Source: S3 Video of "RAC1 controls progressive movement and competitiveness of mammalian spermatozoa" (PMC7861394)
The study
The authors use computer-assisted sperm analysis (CASA) to test whether the small GTPase RAC1 has a role in the swimming of mammalian sperm, using RAC1 inhibitors and mice of different t-haplotype genotypes.

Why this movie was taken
It belongs to a dose series (control, 5, 25 and 50 µM) of the RAC1 inhibitor NSC23766. Wild-type (+/+, C57BL/6J) mouse sperm from the cauda epididymis were incubated for 30 min with 25 µM inhibitor in a capacitating medium, then filmed at 37°C in a 100 µm deep chamber. Single panel, 4x dark-field, no fluorescent marker: sperm are bright on dark. Software overlays each head's trajectory: blue (looks cyan), progressive (straightness above 50% and average path velocity above 50 µm/s); green, motile but less progressive; red, immotile; yellow, late tracks (started after the first 10 frames). White/grey tracks and the blue rectangle are not explained. Full tracks are already drawn in the first frame. 90 frames at 60 per second, 1.5 s. No scale bar or clock; the logo is the CASA maker's.

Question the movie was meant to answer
How do wild-type sperm swim, and what shapes are their paths, after this inhibitor dose?

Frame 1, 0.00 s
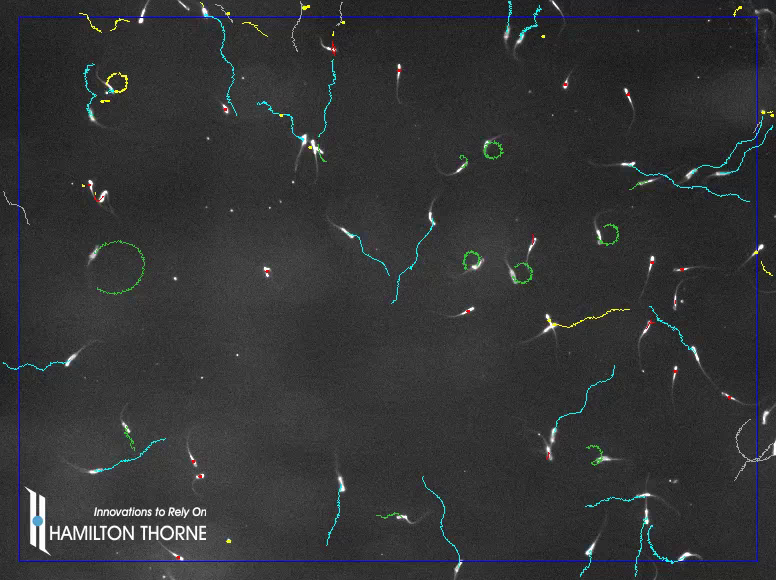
These are mouse sperm, each a head carrying the DNA, a mitochondria-packed midpiece and a long flagellum. Dynein motors slide the flagellum's microtubules to make it bend. In capacitating medium, bicarbonate and calcium normally raise cAMP and PKA signalling and strengthen the beat. A fairly symmetrical beat, or an asymmetrical one averaged out as the cell rolls, carries a sperm roughly straight; mouse sperm that do not roll swim in circles set by the asymmetry of their beat (PMC4354980). RAC1 is a GTPase switch, and NSC23766 hinders its loading by certain exchange factors. The experiment asks whether blocking this switch changes how the cells steer.

The tracks, which already hold the later movement, show a mixed population after 30 min at 25 µM. About twenty cells still progress along gently wavy paths, the small zigzags probably reflecting head yaw as the tail beats. About seven others, most of them right of centre, trace tight, nearly closed loops, barely wider than the bright head and midpiece are long and less than half the sperm's visible length. One cell at the left and another at the right edge draw broader arcs. These cells have working motors but turn persistently, probably from a one-sided beat without effective rolling. About twenty more are scored immotile, some with extended tails. Without the control, none of these fractions can yet be attributed to RAC1 inhibition.

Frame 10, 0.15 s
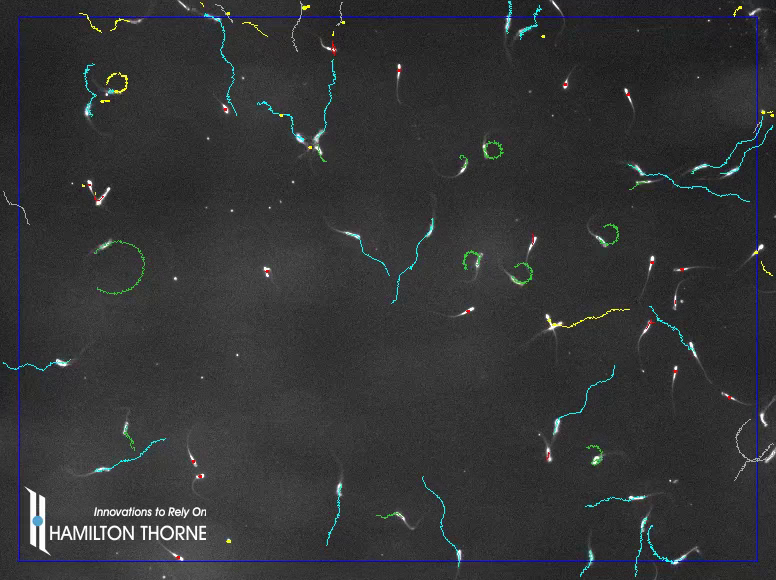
The motile sperm turn flagellar bending into thrust over several beats, and they differ mainly in how they steer. In the tight loopers and the broad-arc cell, the head rocks about 20–26 times per second, so 0.15 s already holds three or four cycles, each probably one beat (rates above 30 per second could not be told apart at this frame rate). Progressive cells advance by a modest fraction of their body length. The one leaving at the left makes a single slow, large change of head tilt instead, so not all cells move to the same rhythm.

The broad-arc cell covers at least as much ground as many progressive cells, so its low straightness score reflects turning, not weak motors. The tight loopers move about half as fast but clearly follow their curves. They turn counterclockwise in this view, whereas the broad-arc cell and a second broad turner at the right edge go clockwise. A fixed bend bias could give either sense: in mouse sperm that did not roll, cells showing the right cheek of the head circled counterclockwise and those showing the left cheek clockwise (PMC4354980). The heads are too small here to tell which face is up.

Most sperm scored immotile keep their heads in place, and their extended tails hardly change shape. They therefore lack an effective beat, though the frames cannot separate death from quiescence or inhibitor toxicity. In the V-shaped group at the left, however, one curled sperm straightens, so it is still bending.

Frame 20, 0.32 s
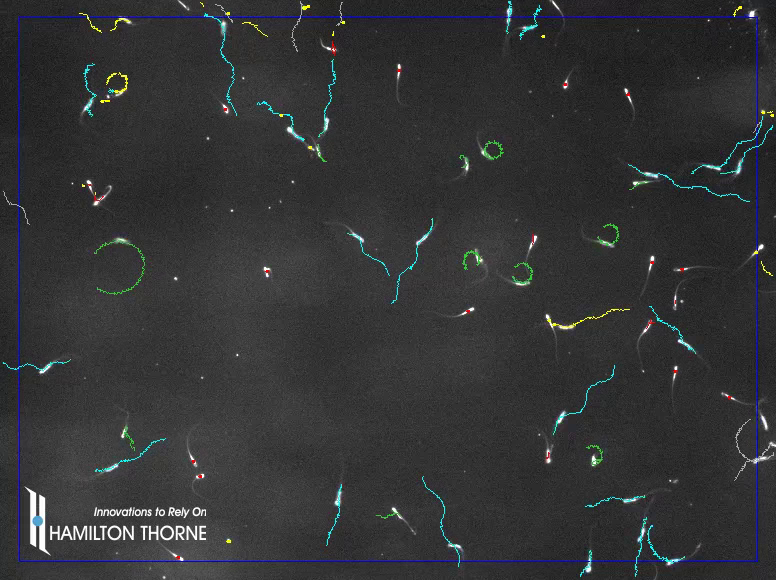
Beat and steering act on different timescales here. In the progressive cell leaving at the left, the head swings through a large angle in essentially one direction while the cell advances, half of a slow cycle that repeats about three times per second. This could be an unusually slow beat, or a change of side as the cell rolls. The broad-arc cell rocks its head far faster, about 26 times per second, and each swing rides on a steady clockwise turn. The tight loopers, rocking at 20 or more per second, keep their turning sense too, as expected if the flagellum's average bend is biased.

Near the centre-right, a motile sperm swims clear of an immotile one it overlapped. Its late track therefore probably reflects software separating two cells, not a sperm starting to swim.

In the V-shaped immotile-scored group, one arm curls into a hook without travelling. This arm is probably a flagellum, so some "immotile" cells still bend actively.

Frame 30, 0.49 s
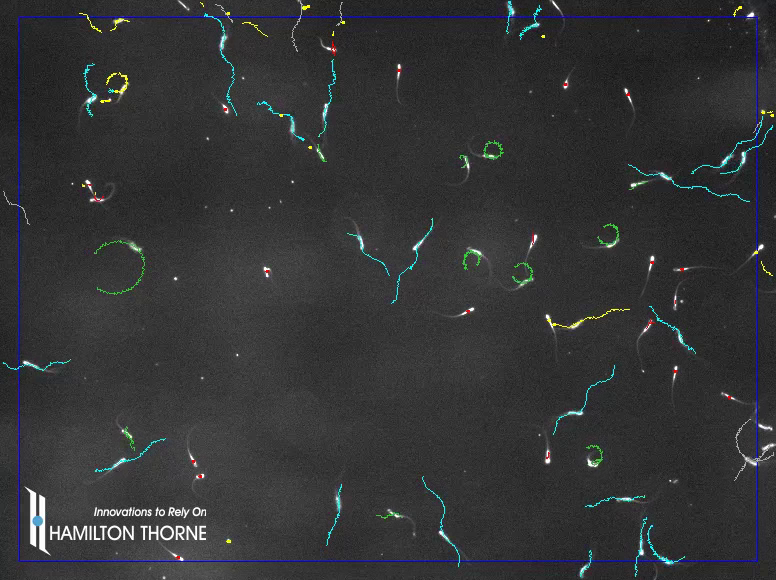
Progressive sperm now turn the other way. The cell leaving at the left tilts back opposite to its last swing while still advancing, completing a slow cycle of roughly a third of a second. The cells in the centre and at the lower right also change tilt strongly as they travel, but more slowly, and with a head rocking of some 23–26 cycles per second superimposed. The fast rocking is probably each flagellar bend pushing the head sideways and the next reversing it; the slow swing bends the path itself, probably through a temporary bias or a roll.

The tight loopers gain much less ground but keep their counterclockwise sense, while the broad-arc cell continues clockwise. Their turning bias thus outlasts individual swings, consistent with a standing asymmetry in the flagellum's bend.

The hooked arm in the V-shaped group is very probably a flagellum: its curl opens into a wider arc while the attached head pivots almost in place. This sperm is still bending, perhaps stuck to its neighbour or too weak to travel, so its immotile score reflects lack of displacement. Most other immotile-scored cells remain still.

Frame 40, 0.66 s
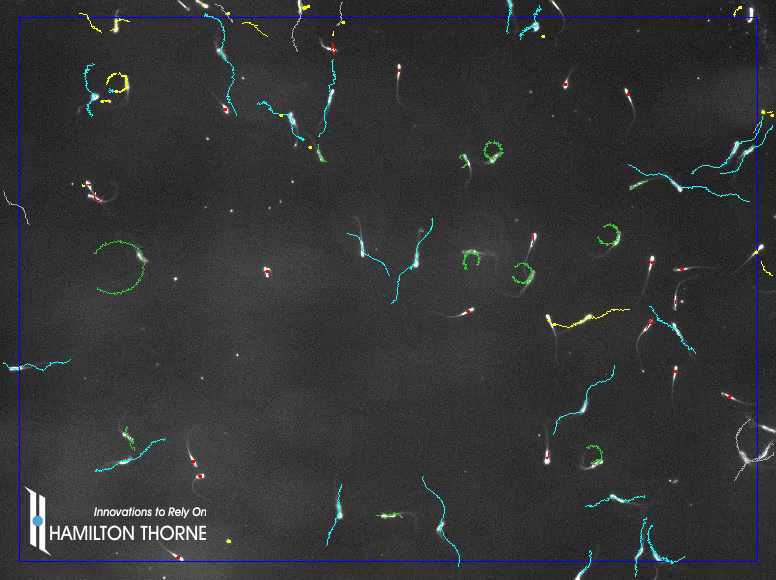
The progressive sperm weave as they travel. The cell in the lower right half swings its head from nearly level to steep as it climbs its path, part of a slow swing that takes about 0.7 s per cycle, while its head also rocks some 24 times per second. The cell below the paired cells at the right edge steepens and then partly swings back. The slow turns shape the wavy path, and the fast rocking is probably the beat.

Each tight looper covers only part of its circle, still counterclockwise. It turns roughly 25–65° in 0.17 s, so a full loop takes about 1.5 s and some thirty beats; its curvature reflects a bias summed over many beats, not one wide swing. In the looper nearest the centre, the flagellum behind the head flattens and curves again about every 0.05 s, so this tail is not locked in a bend but beats around a curved average shape. The broad-arc cell keeps turning clockwise.

Beating also occurs without useful travel: the short-track cell at bottom centre levels its head almost in place, and the hooked sperm pivots again without leaving its neighbour.

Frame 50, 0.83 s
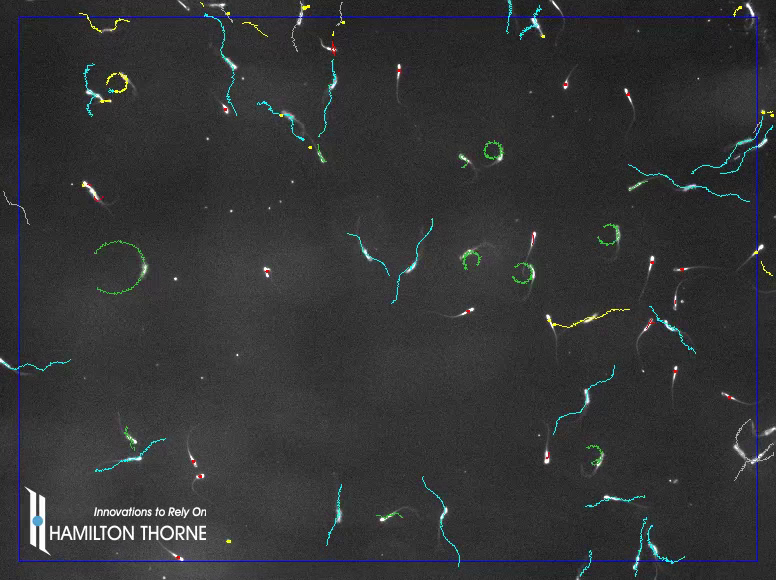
The motile sperm add three or four more fast beats, and the tight loopers now show a bias they share. In all seven tight loopers, including the late-tracked one at the upper left, the head creeps counterclockwise. The clockwise turners are on broader curves: the broad-arc cell, now down the far side of its arc, and a second cell rounding a curve at the right edge. If each sense corresponds to the cheek of the head facing the viewer, as in mouse sperm that do not roll (PMC4354980), the tight loopers probably all hold the same face up. The sample is small, and the shared sense alone does not implicate RAC1.

The progressive sperm reverse their head tilt again while travelling: the left-hand cell swings from nearly level to oblique as it leaves, and one near the centre goes from upright to diagonal.

The hooked sperm unbends and lines up with its neighbour without swimming away. Its flagellum therefore still drives bending in both directions, favouring tethering or weak thrust over a locked tail.

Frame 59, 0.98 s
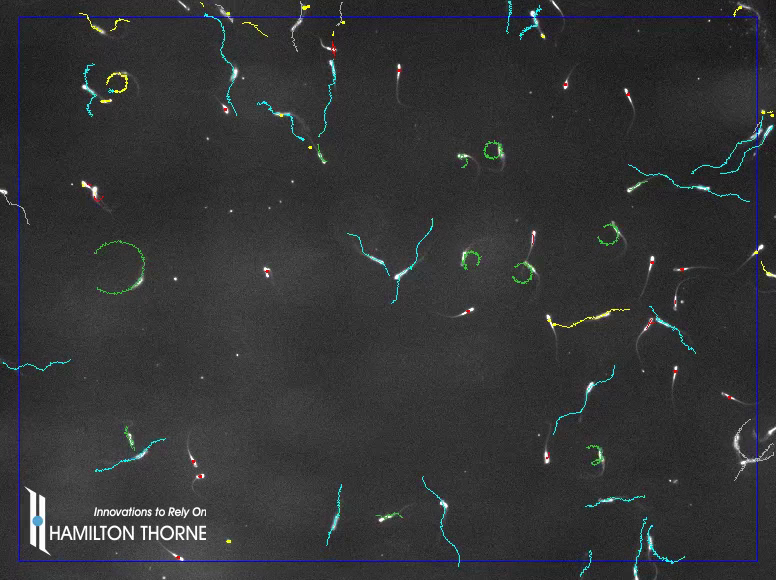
The turning sperm beat well inside the time they take to turn. In the looper just below an immotile-scored sperm, right of centre, the head rocks from upright to tilted and back about three times while it gains only a short piece of its loop, a rate near 20 per second. The fine teeth on the loops are this rocking. The late-tracked progressive sperm rocks as fast, about 25 times per second, so circling and progressive cells share a similar rhythm. The tight loopers still creep counterclockwise and the broad-arc cell clockwise, so the bend bias outlasts many beats.

The hooked sperm bends away from its neighbour again, still without leaving. This repeated bending and straightening further supports a working flagellum whose thrust is resisted or too weak. The immotile-scored sperm above the looper is not quite still either: it has crept slowly head-first while its head turned more upright.

The two central progressive cells converge, the left-hand one exits, and another sperm swims in at the left edge, so the sampled population changes through ordinary traffic.

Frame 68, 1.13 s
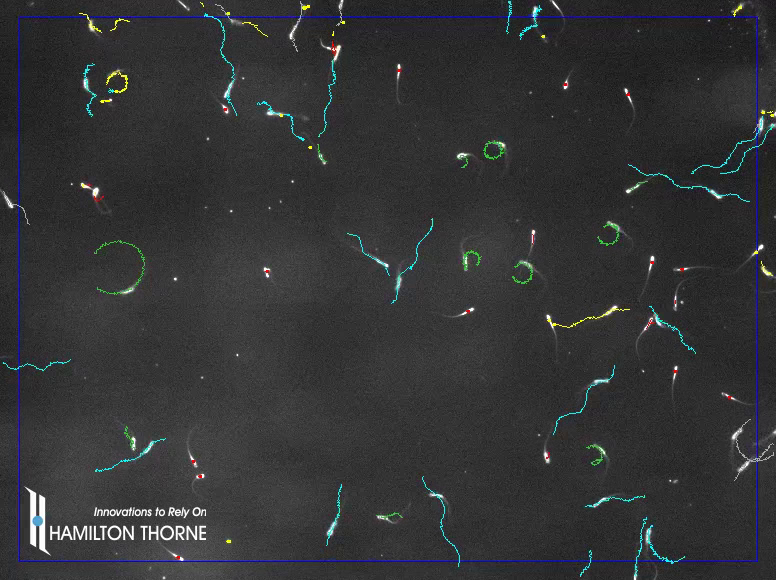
The tight loopers beat fast but turn slowly. In the two loopers nearest the immotile cells on the right, the head rocks between steep and nearly level about three times in 0.15 s, yet creeps only a short way counterclockwise. That is some 20–23 cycles per second, fast for mouse sperm: bicarbonate alone took them to about 7 beats per second (PMC2991337), and a strong rise in cAMP to about 18 (PMC4298566). A small bias per beat could therefore close a circle.

Progressive cells rock too: the lower-right one goes from steep to nearly level, with smaller, faster reversals on the way, while still advancing. Steering, not the ability to beat, thus remains the clearest difference between these groups. The broad-arc cell continues clockwise along the end of its arc.

The two central progressive cells do not collide; the right-hand one passes ahead and straightens upright, so their convergence was probably just crossing traffic.

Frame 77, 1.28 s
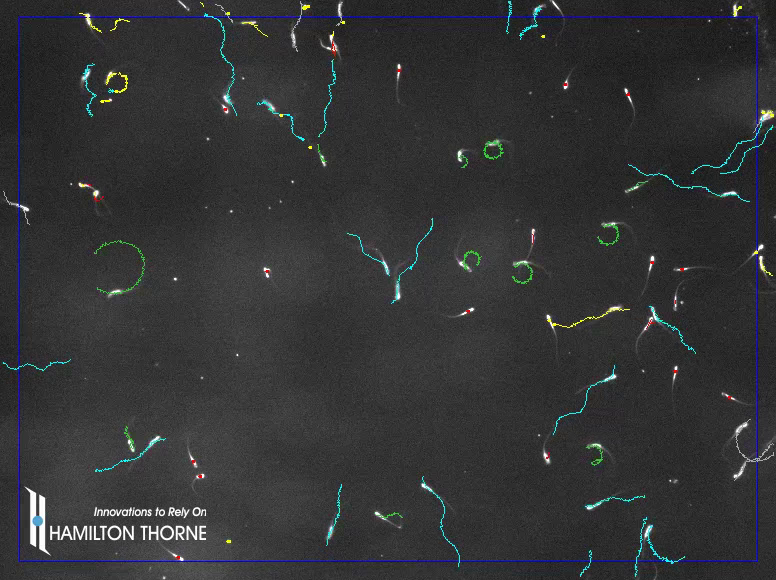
Progressive sperm appear to steer on two timescales: fast head rocking rides on slower, alternating turns. The cell crossing the right half swings from pointing obliquely downward to nearly level as its path bends, while smaller reversals continue. The lower-right cell turns from level to oblique where its wavy track bends upward. These slow turns recur about one and a half to two times per second in these two cells, against 24 or more rocking cycles, so each lasts several beats. In other mouse sperm, straight paths are built from episodes biased to one side and then the other, separated by rolls (PMC4354980); rolling or a switching bend bias may do the same here. Because the turns alternate, they largely cancel.

In the tight loopers, the turns do not cancel. The two nearest the immotile cells on the right go from steep to flatter and back about every 0.05 s, yet they creep only counterclockwise. Their faint tails trail in a curve outside the loop, as expected from a curved average flagellar shape. The broad-arc cell continues clockwise.

The short-track cell at bottom centre tilts again with little advance, so its slow bending still yields little travel.

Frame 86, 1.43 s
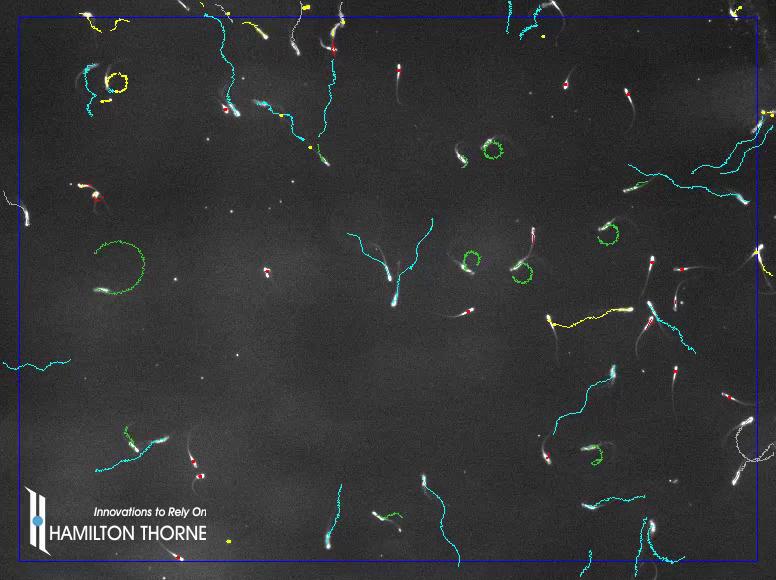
The turning sperm are finishing their circuits, which shows how speed and steering together set loop size. The tight loopers creep further counterclockwise. The two nearest the immotile cells on the right come off the tops of their loops as their heads tilt from nearly level to oblique. With the tracks almost complete, most followed loopers have turned through roughly 290–370° in 1.43 s. At 20 or more beats per second that is only about 10° per beat, so a modest bend bias would suffice. The broad-arc cell, still clockwise, has turned nearly as far in angle, but around a circle almost three times wider and at about twice the speed. Steering is therefore not the whole difference: the tight loopers also make less headway per turn, so weaker net thrust probably helps tighten their circles.

Progressive cells still weave: the one crossing the right half swings from level to steeply downward, while the one at lower right turns upright. This dose thus leaves vigorous, curved and immotile swimmers together.

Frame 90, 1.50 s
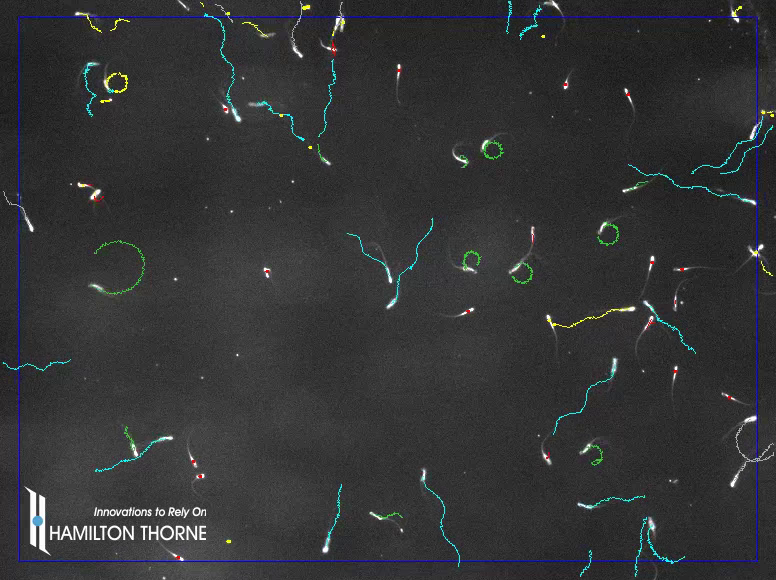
The motile sperm are still beating vigorously as the recording ends, and in the loopers the one-sided turn remains superimposed on each beat. In the looper furthest to the right, the head goes from flatter to steeper, back toward flatter, then steep again in 0.07 s, in line with its rate of about 23 cycles per second over the whole film. Its net movement is only a small counterclockwise step, while the broad-arc cell tilts further along its clockwise path.

In the progressive cell nearing the right edge, the head goes from steep to flatter as the cell advances, and the right-hand central cell turns from nearly upright to oblique. These swings need not turn the path, because opposite swings can cancel.

The motile cells therefore still have ATP and working dynein at 25 µM. Biased flagellar bending probably explains the circles. In the companion films, circling rises with dose, from no closed loops in the control field to about fifteen at 50 µM, which fits an inhibitor effect on steering, although one field per dose cannot prove that RAC1 is the target.

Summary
Each motile sperm uses dynein to bend its flagellum; balanced bends carry it along a weaving path, whereas a persistent one-sided bias probably bends its path into a circle. From 0 to 1.50 s, progressive cells advanced as their heads rocked, and some left the field. Seven tight loopers turned counterclockwise, and most had come nearly full circle by 1.43–1.50 s; the broad-arc cell at the left and another cell at the right edge turned clockwise. Heads of loopers rocked about 20–26 times per second and those of most progressive cells about 16–29, probably once per beat, while progressive paths swung more slowly, about one to four times per second. Loopers therefore turn only about 10° per beat, and at about half the speed of the broad-arc cell, weaker headway probably tightens their circles. Many other cells stayed in place, but a sperm in the V-shaped pair bent and straightened its flagellum throughout without leaving. Motors and energy supply thus still work in the motile cells at 25 µM.

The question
After 30 min at 25 µM, wild-type sperm swim in three main ways: about twenty progress along weaving, overall fairly straight paths; about seven trace tight, nearly closed circles, with a few broader arcs; and about twenty are scored immotile, a few of them still bending or creeping. Heads rocking while their cells advance or circle show vigorous beating. The movie answers clearly what path shapes occur, but only partly how the sperm swim, because tails are faint and 60 frames per second barely resolves the beat: rates above 30 per second would be misread. The tracks at 0.00 s show the shapes; 0.49, 0.83, 1.28 and 1.50 s show the cells following them. In the companion fields, closed loops number none in the control, one wide circle at 5 µM and about fifteen at 50 µM, and control cells swim mostly straight. This fits a dose-dependent effect of the inhibitor on steering, but each dose is one field, and the drug could act through something other than RAC1.

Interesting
1. Every tight looper turned counterclockwise, while broader turners went clockwise. In mouse sperm that do not roll, the cheek facing the viewer sets the turning sense, right cheek counterclockwise (PMC4354980), so these loopers may all show the same face. The shared sense is certain here, but at 50 µM tight loops run in both senses, nine to seven, so it may be chance or depend on which wall the cells swim along. Record head face and rolling at the upper and lower walls, with and without inhibitor.

2. Some immotile-scored sperm move. The hooked sperm bends repeatedly. Two others, one below the right-hand progressive track and one above a looper right of centre, creep slowly head-first over the whole film, while most immotile neighbours stay put, which argues against flow. They may be tethered or weak. High-speed imaging with a viability dye would separate live, stuck and dead cells.

3. Progressive cells weave more slowly than they rock, so each turn spans several beats; the cell leaving at the left shows mainly the slow swing, about three per second. Rolling or alternating bend bias could cancel turns that loopers accumulate, and loss of rolling is a good candidate for what the inhibitor changes. I am sure of the two timescales, not their cause. Filming at several hundred frames per second, with calcium imaging, could distinguish these.

